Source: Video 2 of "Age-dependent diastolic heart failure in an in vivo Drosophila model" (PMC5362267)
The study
The authors image the heart through the cuticle of the dorsal abdomen in intact, unanaesthetised flies, convert wall movement into chamber diameter over time, and test how age and loss of potassium channel subunits affect the heartbeat. sandman (CG8713) encodes a two-pore potassium channel subunit; the mutant is a small deletion that also removes most of the neighbouring gene CG8712.

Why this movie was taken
It compares 50-day-old females, wild-type (top panel) and sandman mutant (middle and bottom panels). Grey images show tdTomato, expressed in heart muscle cells and some other muscles; the imaged region contains the second and third heart chambers. Yellow marks are automated calls of the two heart wall positions. At left, a streaming 1 s window plots chamber diameter (axis in µm); red triangles mark the start and blue triangles the end of each detected contraction. Recorded at 120 frames per second, shown at one-third speed. No printed clock or scale bar.

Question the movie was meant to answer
Does loss of sandman change how the heart contracts and relaxes in 50-day-old flies, and if so, how?

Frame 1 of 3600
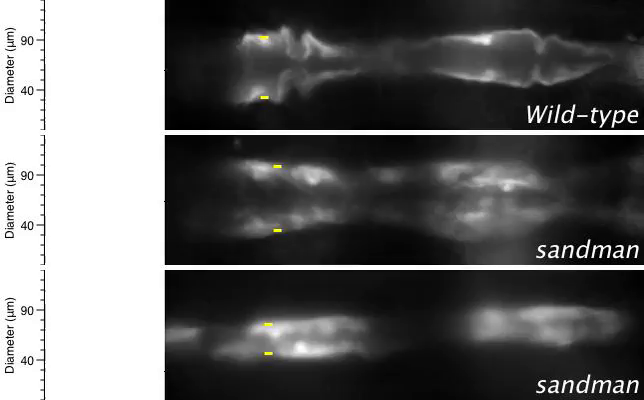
The fly heart is a muscular tube beneath the dorsal cuticle, its wall made of paired cardiomyocytes marked here by tdTomato. It is known to be myogenic: calcium entry drives each contraction, potassium efflux repolarises the muscle, and relaxation plus elastic recoil and suspensory muscles reopen the lumen. Haemolymph enters through ostia, valved slits in the wall, and is pumped along the body in an open circulation. Sandman is a two-pore potassium channel subunit, so its loss could plausibly slow repolarisation or destabilise resting potential, altering contraction length or rhythm. The deletion also removes most of CG8712, so a defect would not by itself implicate sandman alone.

The wild-type heart's measured chamber is about 60 µm across, with paired inward folds that are probably ostia, while its neighbour is narrower, so the two chambers are probably at different phases of a beat. The first mutant's chamber is about as wide. The second mutant's walls lie less than half as far apart and look thick and bright, as expected if the muscle has shortened, although a constitutively narrow heart would look the same. Dimmer stretches between chambers may reflect overlying cuticle rather than missing muscle. The traces are still empty, so one instant cannot distinguish beat phase from a lasting defect.

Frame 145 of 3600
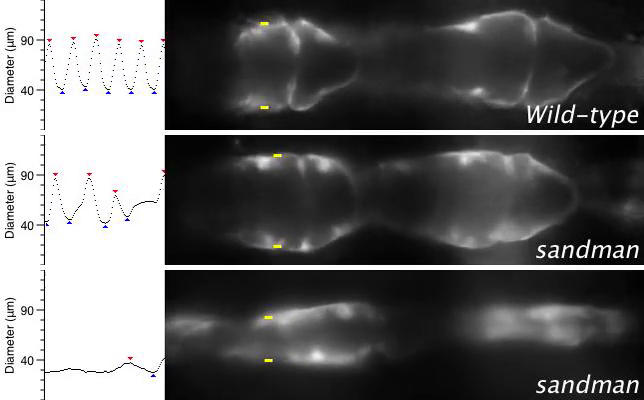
The two mutant hearts fail mainly in relaxation and rhythm. Over this 1.2 s, the wild-type heart beats regularly at about five per second, each chamber closing to about 40 µm and reopening promptly to 85-90 µm. The first mutant squeezes about as deeply, so its contractile force seems preserved, but it contracts early from an incomplete opening near 70 µm, then stalls near 60 µm for about 0.2 s before springing open. The neighbouring chamber stays narrowed throughout that early opening and squeeze, so it seems to miss the release altogether and the two chambers are not in step.

The second mutant stays near 30 µm for most of the interval, but it is not silent. It creeps open to about 39 µm, tightens slowly to about 26, a movement marked as a contraction, then opens to about 44 µm in under 0.1 s while its neighbour stays narrow. This favours sustained contraction over a fixed narrow tube, probably from poor repolarisation and lingering calcium, although stiffening or CG8712 loss could contribute.

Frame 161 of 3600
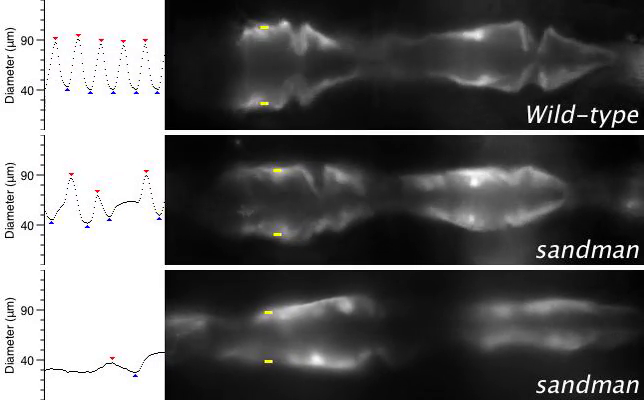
The wild-type contraction is a travelling wave. Over this 0.13 s, the first chamber squeezes within about 40 ms, and its neighbour narrows later, when the first is almost closed, then is still narrow as the first reopens past 60 µm. This delay probably reflects excitation passing between coupled cardiomyocytes, so a short lag between chambers is not by itself a defect; a chamber that fails to reopen for a beat, as the first mutant's neighbour did, is a different matter. In the reopening chambers the ostial lips fold inward, as expected of valves admitting haemolymph.

Having fully opened, the first mutant makes a nearly normal beat, although it bottoms out near 50 µm rather than 40. Both its chambers narrow and the first is already re-expanding, so its stalls are intermittent.

The second mutant's opening slows to a plateau near 48 µm, about half the wild-type diameter. Its neighbour, closed at first, now parts into a visible lumen, showing that its narrowness was at least partly reversible contraction. Slow repolarisation remains a plausible cause, but voltage and calcium are not measured here.

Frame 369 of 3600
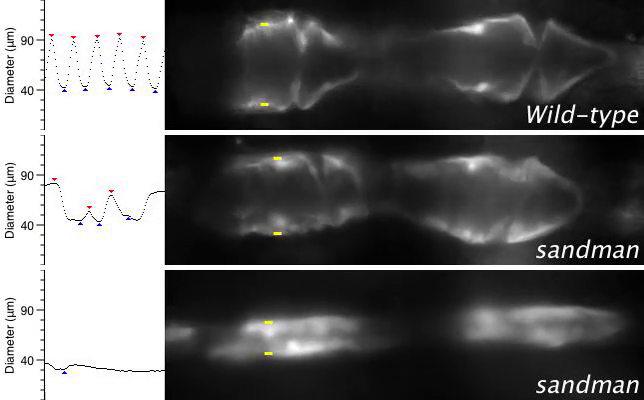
Both mutant hearts can still shorten quickly, but they let go poorly. Over about 1.7 s, the wild-type heart keeps its rhythm of roughly five full beats per second. The second mutant's chamber creeps open to about 60 µm, so the 48 µm I called a plateau was only slow relaxation. It then contracts abruptly to about 40 µm, sags to 30, and stays near there for most of a second, barely rebounding. Its neighbour narrows with that first squeeze, so excitation probably reaches it, but it then widens again while the measured chamber tightens, perhaps refilled by displaced haemolymph, before closing for good about 0.3 s later. The two chambers therefore lock into contraction at different times.

The first mutant now also stalls while contracted, holding near 43-45 µm for about 0.2 s. One attempted relaxation reaches only about 53 µm before the muscle tightens again, while later ones reach 70 µm or more. This suggests re-excitation before repolarisation is complete, as expected if potassium efflux is weak. Stiffness alone would not explain such variable beats.

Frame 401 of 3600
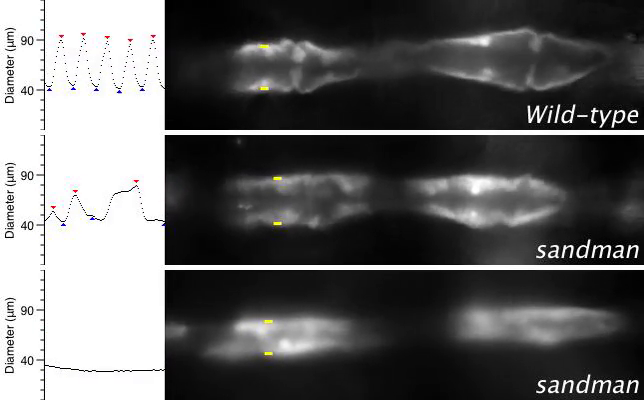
The first mutant's cardiomyocytes shorten quickly but stay contracted. Its chamber rises from a partial-opening plateau near 74 µm to about 80 µm, collapses to about 45 µm in well under 0.1 s, then holds near 43-45 µm for over 0.13 s. Over that hold, the wild-type heart fully reopens and squeezes again. Fast shortening with a flat, closed plateau fits prolonged depolarisation and slow calcium removal, as weak potassium efflux would predict.

In this beat the first mutant's neighbouring chamber narrows first, while the measured one is still wide, the reverse of the wild-type order. The late rise to 80 µm may be haemolymph displaced from that neighbour. Fly hearts are known to reverse beat direction normally, so this order is not itself a defect.

The second mutant stays near 30 µm, with no contraction marked in its last full second, consistent with sustained contraction.

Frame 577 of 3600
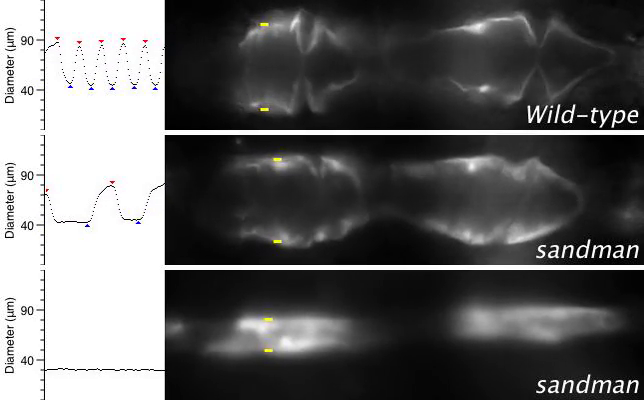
The two kinds of heart wait in opposite states. Over this 1.5 s, the wild-type heart lingers once while relaxed, its opening slowing toward about 88 µm before it contracts; this is probably a brief pacemaker delay. Afterwards its neighbouring chamber is already wide as the measured one reopens, the reverse of the earlier order, so the wave has probably changed direction, as known in healthy fly hearts.

The first mutant waits while contracted. It beats about two or three times per second, and after each fast squeeze its cardiomyocytes hold near 43-45 µm for roughly 0.15-0.3 s. Relaxation, once begun, is complete and smooth, without the stalled openings seen earlier. It reaches about 80 µm after the longest interval but only about 72 µm after shorter ones. The near-constant floor with variable duration points to variable termination of contraction, probably repolarisation, more than to weak force or a fixed stiff wall.

The second mutant stays near 30 µm, its neighbour also narrow, without a detectable beat: it has now held for at least 2.4 s.

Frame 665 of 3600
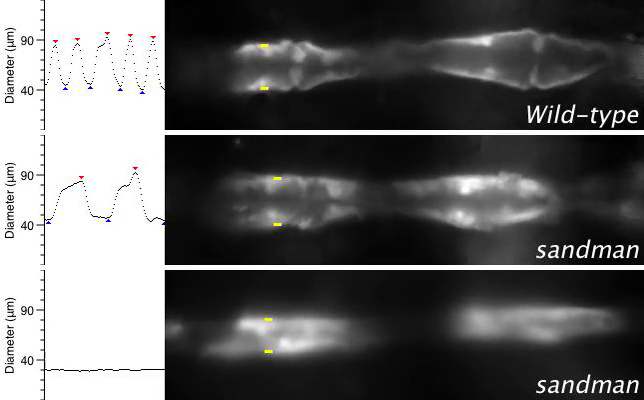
Both beating hearts switch the direction of their contraction wave over this 0.7 s. The wild-type heart does so around one lingering relaxation: its measured chamber then closes first, with the neighbour fully open, restoring the earlier order. The first mutant's neighbour leads one squeeze, but in the next the measured chamber is already closed while the neighbour is still wide. Conduction can therefore run either way in this mutant.

Before that second squeeze, the first mutant's opening stalls near 75-78 µm, then rises to about 92 µm, its widest so far; the stalled openings absent in my last note have returned. The neighbour is also wide at this peak, so the late filling probably comes from beyond these chambers, not from the neighbour as I suggested at frame 401. The muscle's extensibility is clearly preserved, yet it still holds near 45 µm for about 0.15 s after squeezing, pointing again to delayed relaxation.

The second mutant remains near 30 µm, now for at least 3.1 s.

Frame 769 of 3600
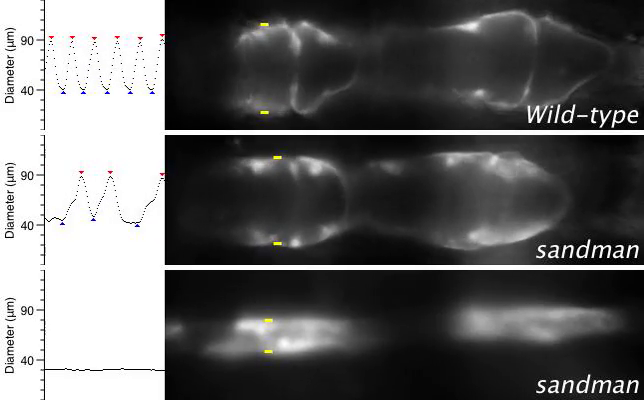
Prolonged contraction in the first mutant varies from beat to beat, while slow reopening persists. Over this 0.9 s, its cardiomyocytes twice hold near 42-46 µm for about 0.1 s or more, but between those holds they squeeze to about 47 µm and release at once. Even then, reopening takes about 0.14 s, against about 0.08 s in wild type, and pauses near 60-65 µm before reaching 90. All three openings show this two-step course, so incomplete repolarisation or lingering calcium probably slows the muscle's release, although delayed filling could contribute. Peaks come about 0.25 s and then 0.43 s apart, so irregular timing is largely carried by the variable hold.

At the first peak the neighbouring chamber is distinctly narrower, but at the next two both are wide, so haemolymph from the neighbour may contribute to some late fillings but not all.

The wild-type heart stays regular, swinging between about 38-40 and 91-94 µm. The second mutant remains near 30 µm, now for nearly 4 s.

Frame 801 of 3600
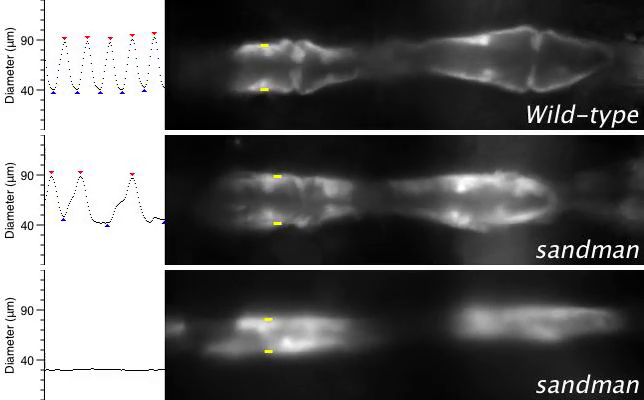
Both chambers of the first mutant contract in sequence but then stay shut together, so its failure to relax is not confined to the measured site. Over this 0.27 s, the measured chamber collapses from about 88 to 60 µm within 50 ms while its neighbour is still wide, and the neighbour follows within about another 50 ms. Quick shortening and onward conduction therefore look preserved. Neither chamber then reopens for at least 0.13 s, the measured one staying near 42-48 µm. Its rise of several micrometres could be a failed relaxation or haemolymph pushed back by the neighbour. A shared hold fits prolonged depolarisation or slow calcium removal throughout the heart muscle.

Meanwhile the wild-type heart closes, reopens past 90 µm and closes again. Its ostial lips turn inward in the measured chamber first, then in its neighbour, as filling begins in wave order; the mutant's show no such inward folding during its hold.

The second mutant remains near 30 µm, now for about 4.2 s.

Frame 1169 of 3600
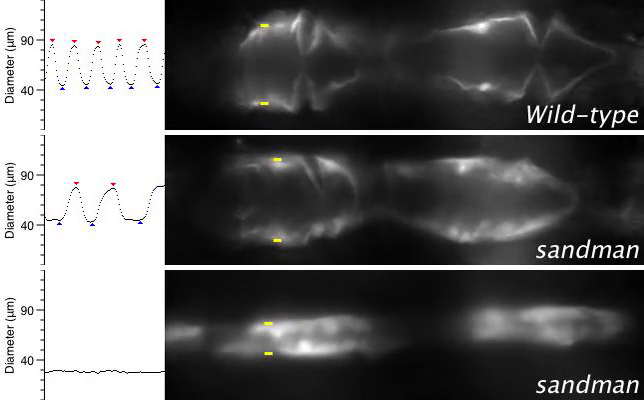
The first mutant's cardiomyocytes alternate between incomplete release and near-normal beats, which makes a fixed stiffness less likely. Over about 3.1 s, one early relaxation reaches only about 60 µm before the muscle tightens again, probably re-excited before recovery. Several quicker openings then reach 82-88 µm, with the measured chamber squeezing first. One later opening creeps to about 80 µm while the neighbour is already narrow, so displaced haemolymph may help the creep, and from this beat on the neighbour leads: the mutant's wave has reversed. The openings that follow are lower, near 78 µm, so peak width may depend on which chamber pumps into which, and not only on how well the muscle lets go. By the end the chamber still holds near 45 µm for about 0.16 s, reopens and levels off near 79 µm with both chambers wide. The variable release still fits unstable repolarisation.

The wild-type heart again lingers relaxed near 86-88 µm, then resumes at its usual rate with a slightly smaller excursion, about 44 to 85 µm. Its neighbour is now already wide as the measured chamber reopens, so the wave has probably reversed again.

The second mutant remains near 27-32 µm, without a beat for about 7.5 s. Its slight shape change came with no opening, so sustained contraction remains likely, though unproven.

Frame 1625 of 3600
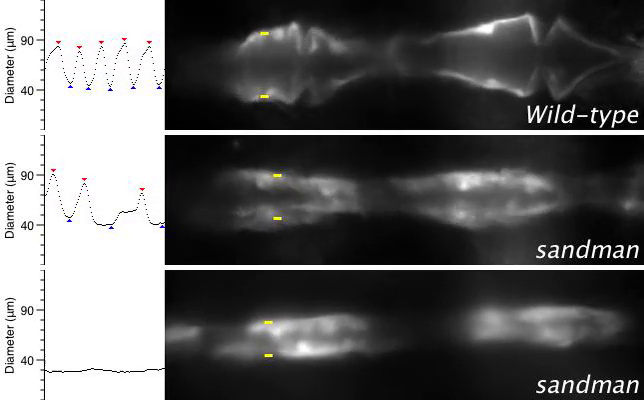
The first mutant's heart fails at different points in relaxation from beat to beat. Over this 3.8 s, its measured chamber repeatedly reopens only to a shelf near 70-84 µm, and the neighbour leads the squeezes that end these shelves. The wave then reverses: with the measured chamber squeezing first, it reaches about 92 µm, so the muscle can still extend. It then clamps near 40 µm for about 0.14 s, releases only to 53 µm, pauses about 0.1 s, yields to 72 µm and closes again, with both chambers now narrowed. The low shelf suggests uneven repolarisation or calcium removal, with weak re-excitation possible during the pauses, but the last step outward could instead be haemolymph arriving from the chamber upstream.

The wild-type heart supports that last reading. It lingers near 84 µm, suddenly widens to about 101 µm, and from that beat its measured chamber leads again, so the extra width is probably upstream inflow into an already relaxed chamber. It later lingers open once more, after which its neighbour leads, and it keeps its five-per-second rhythm, closing fully and reopening at once.

The second mutant only drifts between about 27 and 33 µm, too slowly for a beat; it has not beaten for about 11 s.

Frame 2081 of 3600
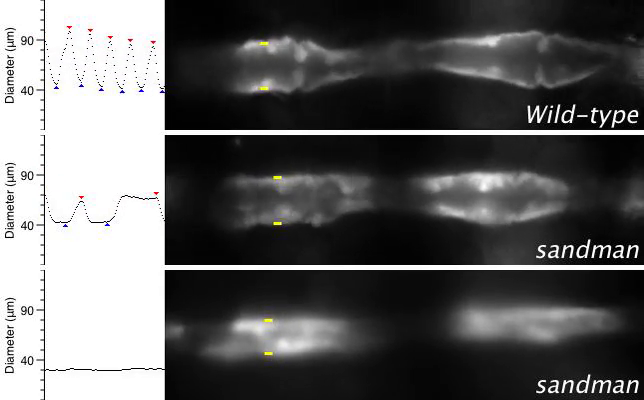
The first mutant's cardiomyocytes now pause at intermediate shortening as well as in full contraction, so its long waits are not confined to the closed state as I suggested at frame 577. Over this 3.8 s, the measured chamber once stays near 40-47 µm for about 0.4 s, with only a slight bump, then springs to about 90 µm. While it squeezes first, its openings pause near 55-60 µm before springing to 80-91. Midway, the neighbour takes over the lead, and the later openings often end near 60-75 µm, so this drop accompanies a change of wave direction and need not mean that release has worsened. In the last second it holds closed near 43 µm for about 0.2 s, reopens to 69 µm and sags to 66 over nearly 0.3 s before squeezing again. Slow filling should widen the chamber, so the sag suggests residual muscle tone, probably from incomplete repolarisation or lingering calcium, although outflow to neighbouring chambers could contribute.

The wild-type heart at first lets its neighbour lead and often lingers open near 75-85 µm, at about 4.5 beats per second. Its measured chamber then takes the lead, opening to about 100 µm, after which its peaks fall to 85-87 and its minima to about 40 µm at nearly six beats per second, as expected if extra filling is being pumped away.

The second mutant stays near 30 µm, now without a beat for about 15 s.

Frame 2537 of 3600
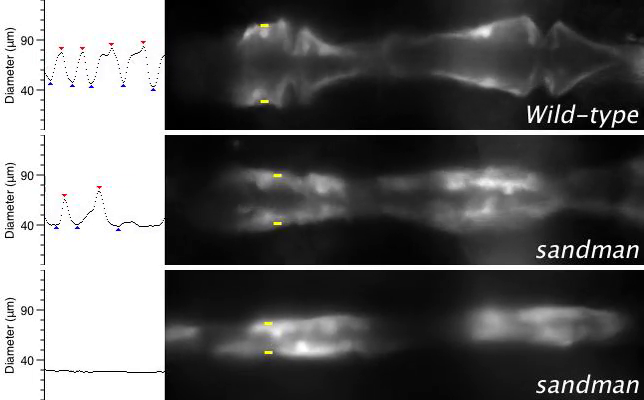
The wild-type and first-mutant hearts both pause irregularly, but at opposite ends of the beat. Over this 3.8 s, wild-type beats briefly lengthen to about 0.3-0.4 s because the muscle lingers open near 75-84 µm; it then squeezes and reopens promptly. My "five-per-second rhythm" was therefore too strict: in an old fly, uneven timing alone need not be a defect.

The first mutant waits contracted, twice holding near 38-43 µm for roughly 0.4 s, the second hold still under way with its neighbour narrow too. Its reopenings often creep to a shelf near 50-57 µm before springing wider, and peaks fall from about 88 to 68-75 µm. Persistent muscle tone from incomplete repolarisation or lingering calcium probably explains both, although poor filling could lower the peaks.

The second mutant's chambers shift lengthwise together, probably carried by abdominal movement, but the measured diameter only drifts to about 28-29 µm: no beat for over 18 s.

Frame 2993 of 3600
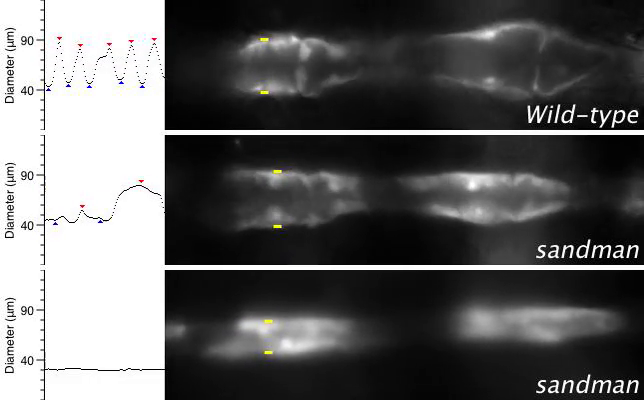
The first mutant's heart switches between three modes: brief shallow beats, prolonged contraction and slow release. Over this 3.8 s, a 0.4 s hold gives way to a fast run, with peaks about 0.25 s apart. Both chambers open wide, past 90 µm in the measured one, but two contractions stop at 58 and 50 µm. Shorter depolarisations admitting less calcium could explain these. Slower beats follow, one reopening creeping over 0.3 s to 80 µm, and a later release failing at 54 µm. The last opening domes near 80 µm, sags to 70, then closes with the neighbour already narrow. Such instability fits erratic repolarisation better than fixed stiffness. It also corrects my "opposite ends" contrast at frame 2537, since this mutant can also linger open.

The wild-type heart keeps five to six beats per second with occasional open pauses. Its measured chamber is now closing first.

The second mutant wavers between about 29 and 35 µm, with no marked contraction for about 22 s; the small bumps could be faint twitches or abdominal movement.

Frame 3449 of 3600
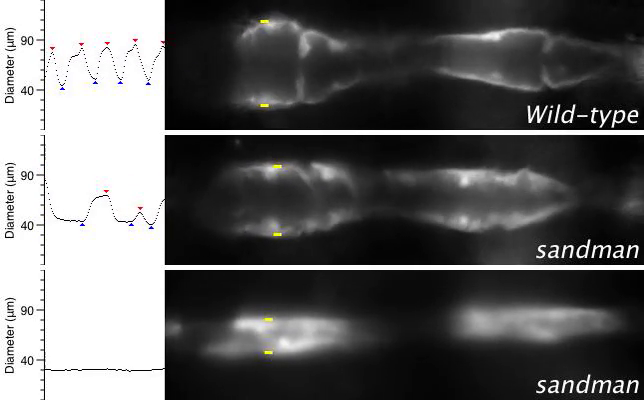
The first mutant's cardiomyocytes now mix weak and full releases in a loosely alternating series. Over this 3.8 s, reopenings that fail at about 52-65 µm are interspersed with full ones reaching 87-95 µm, two of which pause near 62-74 µm first. Three of the full openings come in a stretch when the measured chamber squeezes before its neighbour, so upstream filling probably helps them. In other hearts, such alternation can come from incomplete recovery of calcium handling or repolarisation between beats; here that is a guess. The heart then holds near 43-45 µm for about 0.2 s and, with the neighbour now leading, opens to 70, clamps again, releases to only about 54, and tightens to 40 before reopening. That extra tightening suggests re-excitation rather than passive recoil. In the current opening, near 67 µm, inward-turned flaps suggest its ostia can still admit haemolymph.

The wild-type heart beats about six times per second, then reverses its wave: it slows to about five, its neighbour is now narrow while the measured chamber is wide, and its minima rise from 40 to 48-50 µm. Shallower squeezes therefore occur in a healthy old heart too, here alongside a change of direction, but it still reopens each time.

The second mutant stays near 30 µm, without a beat for over 26 s, consistent with persistent contraction.

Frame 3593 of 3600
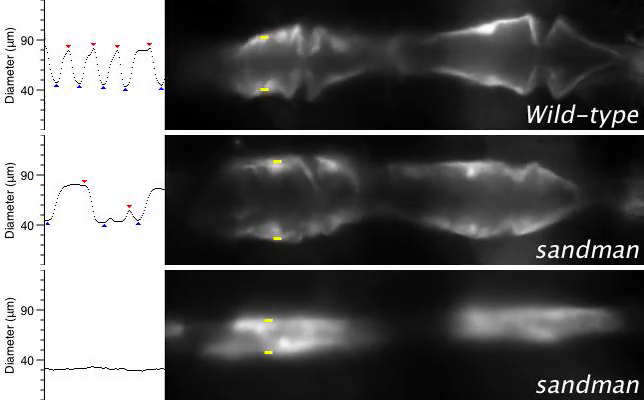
The first mutant's cardiomyocytes still release irregularly. Over this 1.2 s, successive openings reach about 67, 80, 54 and now 76 µm, so the alternation I suggested at frame 3449 does not hold. The 80 µm opening lingers for about 0.2 s, showing that the muscle can stay relaxed. It then shortens quickly, with the neighbour apparently narrowing first, and both chambers stay closed. The measured one remains contracted for about 0.4 s, apart from a faint bump and a failed release to about 55 µm, before springing open. This favours erratic repolarisation or calcium removal, with possible re-excitation, over fixed stiffness.

The wild-type heart keeps about five beats per second between 43 and 82 µm, pausing once while open, then squeezing and promptly reopening.

The second mutant remains near 30 µm, now for about 27 s, probably in sustained contraction. Together, these hearts show impaired, variable relaxation, but two animals lacking both sandman and most of CG8712 cannot assign the cause to sandman alone.

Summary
The fly heart is a muscular tube that pumps haemolymph by alternately squeezing and reopening. In other work, calcium entry drives each contraction and potassium efflux ends it. The wild-type heart averaged about five beats per second, ranging from nearly six to about 3.5 when it lingered open near 18-20 s. Its measured chamber usually swung between about 40 and 85-90 µm and always released promptly: it never stayed below 50 µm for more than about 0.1 s.

The first mutant averaged under three beats per second. It also shortened quickly and could reach 88-95 µm, but its release was erratic. Its closed phase typically lasted more than twice as long as in wild type, with holds of 0.4-0.5 s near 14, 18 and 21 s. Many openings crept, stopped at intermediate shelves or failed near 50-60 µm, the last shortly before 29.9 s.

The second mutant made a faint contraction from about 39 µm near 1 s, opened to about 60 µm and contracted once more within the first 2.3 s. It then stayed near 30 µm for about 27 s, probably in sustained contraction.

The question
Yes, at the level of these animals: both mutant hearts relaxed abnormally. One contracted fast but held contracted for variable times and reopened incompletely or in steps; the other almost stopped beating while narrow. Frames 401, 801, 2537 and 3593 show this most directly; frame 369 follows the second mutant's last clear contraction.

The answer is partial. The movie clearly shows prolonged contraction and irregular rhythm, but only one wild-type and two mutant flies, and the mutants differ greatly. It has no young flies, so it cannot show an effect of ageing. Irregular timing and open pauses are not the defect, because the old wild type has them, as does the 10-day fly in the study's Video 1, which also stalled once near 60 µm. Long closed holds are what separate the mutant. Weak repolarisation is a plausible cause, since loss of another potassium channel, KCNQ, also prolongs fly heart contractions (PMC10130661), but it was not measured, and loss of CG8712 could contribute.

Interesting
1. The second mutant went from partial opening to a lasting narrow state. Its muscle may have two stable states, one depolarised. I am fairly sure of the transition, but unsure of its cause. Voltage and calcium imaging, then optogenetic hyperpolarisation or calcium removal, would show whether the heart can be released.

2. The first mutant often relaxed in steps or tightened again near 52-65 µm. Tightening could be re-excitation before recovery; fly hearts lacking the potassium channel seizure show early afterdepolarisations (PMC5459509). The late spring outward may instead be filling from upstream, because wild type made similar late steps, but from about 80 µm rather than 50-65. The pattern is clear, the cause uncertain. Simultaneous voltage, calcium and diameter recordings could separate these, and heart-specific rescue with sandman or CG8712 would test which gene matters.

3. The contraction wave reversed direction repeatedly in both beating hearts, roughly eight to ten times each in 30 s. When the measured chamber squeezed first, the first mutant opened wider (about 82 against 73 µm on average) and held closed for less time (about 0.10 against 0.16 s). Part of its beat-to-beat variety therefore follows wave direction. I am fairly sure of the reversals, seen in two chambers, but not of why hold time changes. Whole-heart calcium imaging could locate each beat's origin and test whether one pacemaker end is more affected.

